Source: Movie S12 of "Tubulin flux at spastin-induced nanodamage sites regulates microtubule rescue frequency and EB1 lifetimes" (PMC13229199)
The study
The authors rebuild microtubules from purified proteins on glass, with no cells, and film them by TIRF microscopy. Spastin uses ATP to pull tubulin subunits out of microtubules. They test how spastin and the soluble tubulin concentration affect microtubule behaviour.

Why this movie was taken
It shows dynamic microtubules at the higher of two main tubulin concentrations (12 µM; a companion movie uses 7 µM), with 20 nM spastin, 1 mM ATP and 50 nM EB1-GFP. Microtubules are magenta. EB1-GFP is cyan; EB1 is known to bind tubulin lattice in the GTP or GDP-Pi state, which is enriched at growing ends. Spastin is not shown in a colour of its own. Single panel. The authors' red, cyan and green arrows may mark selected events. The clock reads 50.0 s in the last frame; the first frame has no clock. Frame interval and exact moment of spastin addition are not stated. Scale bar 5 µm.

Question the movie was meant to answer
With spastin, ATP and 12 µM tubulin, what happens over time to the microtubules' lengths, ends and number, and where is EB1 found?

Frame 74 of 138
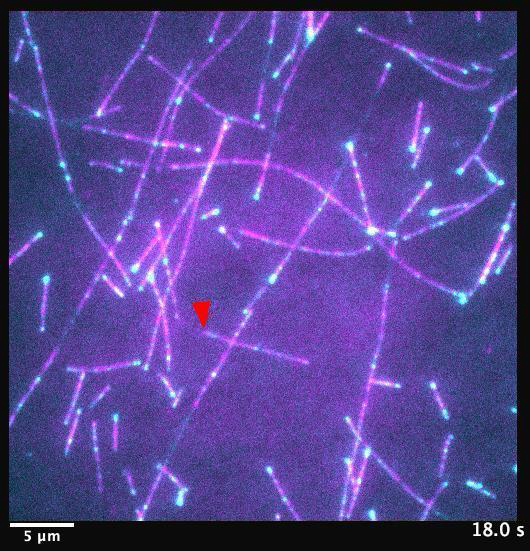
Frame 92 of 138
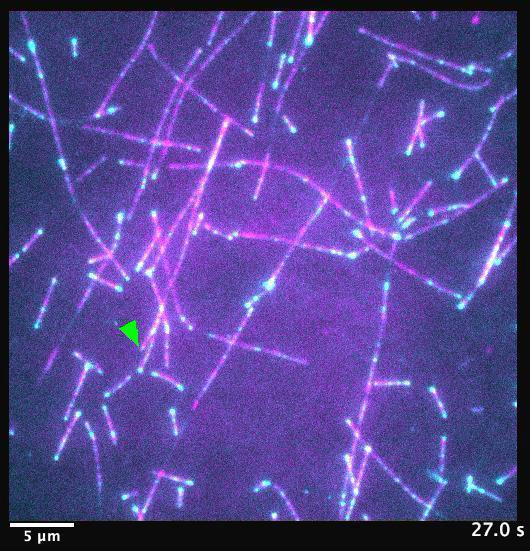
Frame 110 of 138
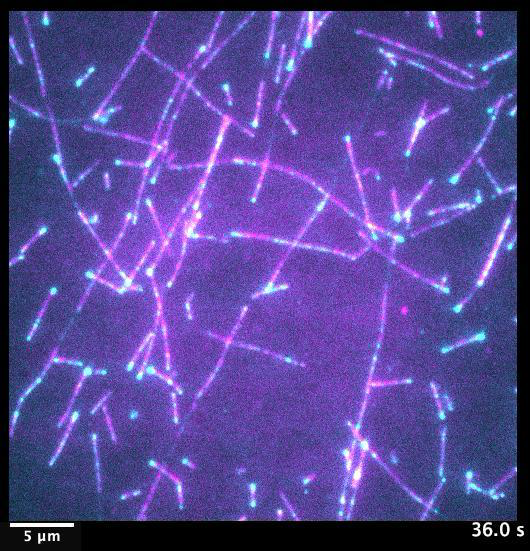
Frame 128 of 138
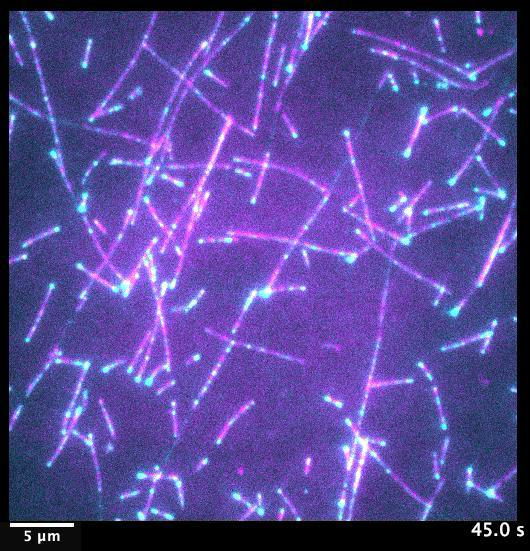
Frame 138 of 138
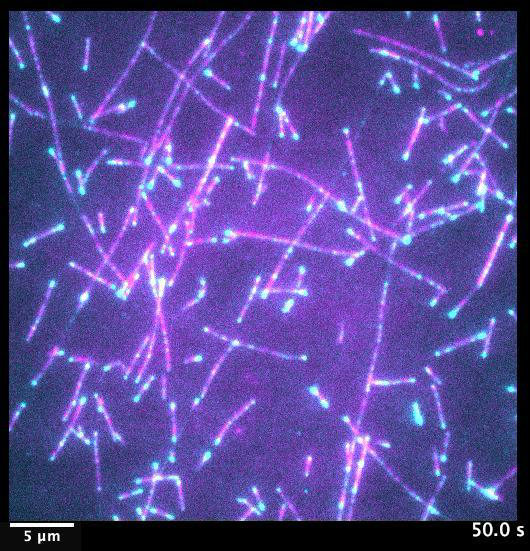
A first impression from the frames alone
A smooth arc turns into a sharp EB1-bright elbow that then persists to the end. Seen: this microtubule ends in a smooth arc at 18 s, but by about 22-24 s it has a sharp corner with a short arm beyond it. EB1 is bright at the corner, and the elbow is still there at 50 s. The central bend, in contrast, parted at about 17 s. Inference: spastin may have made a flexible damaged hinge that tubulin refilled enough to hold for roughly 25 s, so a sharp bend need not lead to a cut. The arm could instead be a separate fragment touching an EB1-capped end.

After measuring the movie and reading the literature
Sharp microtubule elbow is mostly a delayed cut
A smoothly curved microtubule kinked into a sharp, EB1-bright elbow that looked intact for about 18 seconds, but a new EB1-capped limb then grew out of the corner, so it was probably no longer one unbroken filament, and all three similar elbows we followed ended by coming apart.

The deciding test, a visible gap at this corner, came out negative, and no spastin-free control with equally bent filaments is available. What follows is therefore a best reading, not proof.

The elbow is real. The filament's right end is a gentle arc until 18 s, then turns by about 45 degrees within 2-3 s. Just before, a neighbouring curved microtubule comes free of the bright crossing and comes to lie against the arc's EB1-tipped end. That it pushed is inference. EB1 rises after the kink, stays high for about 9 s, then fades between 31 and 37 s.

The claim that the hinge held to the end is not supported. From about 38-40 s a third limb, EB1-bright and containing tubulin, grows out of the corner in line with the arm and past the shaft, at 2.3-2.8 µm/min on a fixed axis. This is above the paper's TIRF growth rate of about 1.8 and near its IRM rate of about 2.3. Meanwhile the shaft swings by roughly 8-10 degrees and the arm does not. The simplest reading is a filament interrupted at the corner, with a growing end there; whose end it is was not tested.

Other elbows point the same way: 3 of 3 that we followed came apart. In S12 the lower-right bend kinks with EB1, is arrowed by the authors as depolymerising and then rescued, imitates an intact EB1-bright elbow for about 15 s, and separates. The lower-left one kinks and parts within about 5 s, again under an authors' arrow. In S6, with 5 nM spastin and capped filaments, a shallower elbow of 19-25 degrees lasts about 20 s before parting. There EB1 was slightly raised before the kink, so the order of EB1 and kinking is not general. These cases were chosen by eye.

Because touching ends can look joined, and the gap test is weak on dim filaments, a joined hinge lasting 15-20 s remains possible for this elbow and for S6, but is not shown.

The paper describes EB1-marked repair and regrowing severed ends; Figs. 3 and 5 and SI Fig. S7 show no held elbow. Breakage at bends is known for motor-driven microtubules, where one study saw no kinked intermediate. What is left as new is small: a visible delay between kinking and separation in a handful of filaments. The rest is ordinary severing and regrowth.

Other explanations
1. Damaged hinge, refilled and continuous to 50 s. For: no gap, corner tubulin rises. Against: growing third limb, uncoupled rotation, 3 of 3 comparison elbows part. About 7%; a side filament over an unbroken lattice is not strictly excluded.

2. Continuous to about 38 s, then cut. For: no gap, static corner, EB1 fading at 31-37 s then a new burst; S6 held a turn of 19-25 deg through frames 64-94 wherever the trace was valid. Against: the gap test cannot see abutted ends; in S12 lower right the minimum goes from -7..6 to 12-29 while two arrowed ends touch. About 38%, nested in the best explanation.

3. Cut at about 20-21 s, ends abutted. For: EB1 jump at frames 80-81; the arrowed look-alike. Against: no outgrowth for 18 s. About 42%, nested.

4. Arm is an unrelated fragment. Against: the arc's own EB1-tipped end turns continuously into the arm. About 5%.

5. Third limb is a drifting or newly landed microtubule. Against: it starts at zero length at the corner and extends on one axis. About 8%.

6. Imaging artefact. Against; about 0.2% of red and green pixels saturate (2% of blue), so EB1 was read in green. Below 1%.

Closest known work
Nearest opened: PMC13229199 (source): spastin damage, EB1-marked repair, regrowth of severed ends, in this very movie. Same reaction; it does not treat bends in the parts read.

PMC13159159 (opened at passages): kinesin-buckled microtubules self-repair but often break at high curvature; the authors saw no kinked intermediate before breakage. Differs: motors, not spastin; here kinked intermediates are seen.

PMC7611741 (opened at passages): bending events precede weakening and breakage of motor-driven microtubules (legend E). Same order; other damage source.

PMC9719553 (opened at passages): breaking rate rises with curvature without severing enzymes; cites kinking of bent microtubules with loss of rigidity.

Vemu 2018 (PMC6510489) and Schaedel 2015 (PMC4620915) could not be opened and remain untested leads.

Left as new: only the visible kink-to-separation delay, with EB1 at the corner, in 3 comparison elbows plus this one.

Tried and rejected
The first gap measure on the lower-right look-alike lost the filament at the steep turn and was replaced by a minimum-cost path. That filament is dim: its minimum was already 6-18 of 42-48 before the arrowed cut, so the gap test is weak there in both directions.

The S6 measurement is also weak: the turn is only 11-25 deg, local tubulin minimum 7-34 against a median of 32-43, and frames 62 and 82 could not be traced. EB1 at the S6 corner was already slightly raised (82 vs 49) at frame 52, before the sharp kink, and reached 110-172 only from frame 66; so 'EB1 always follows the kink' is not claimed. The S6 corner position also moved (y 295-302, then 306-310 from frame 88), so it may not be one fixed hinge.

Outgrowth from the moving corner gave 3.4-3.8 µm/min, inflated by corner sliding; the fixed-axis value is used.

EB1 at bends that hold versus bends that part could not be compared: no followed bend clearly held to the end.

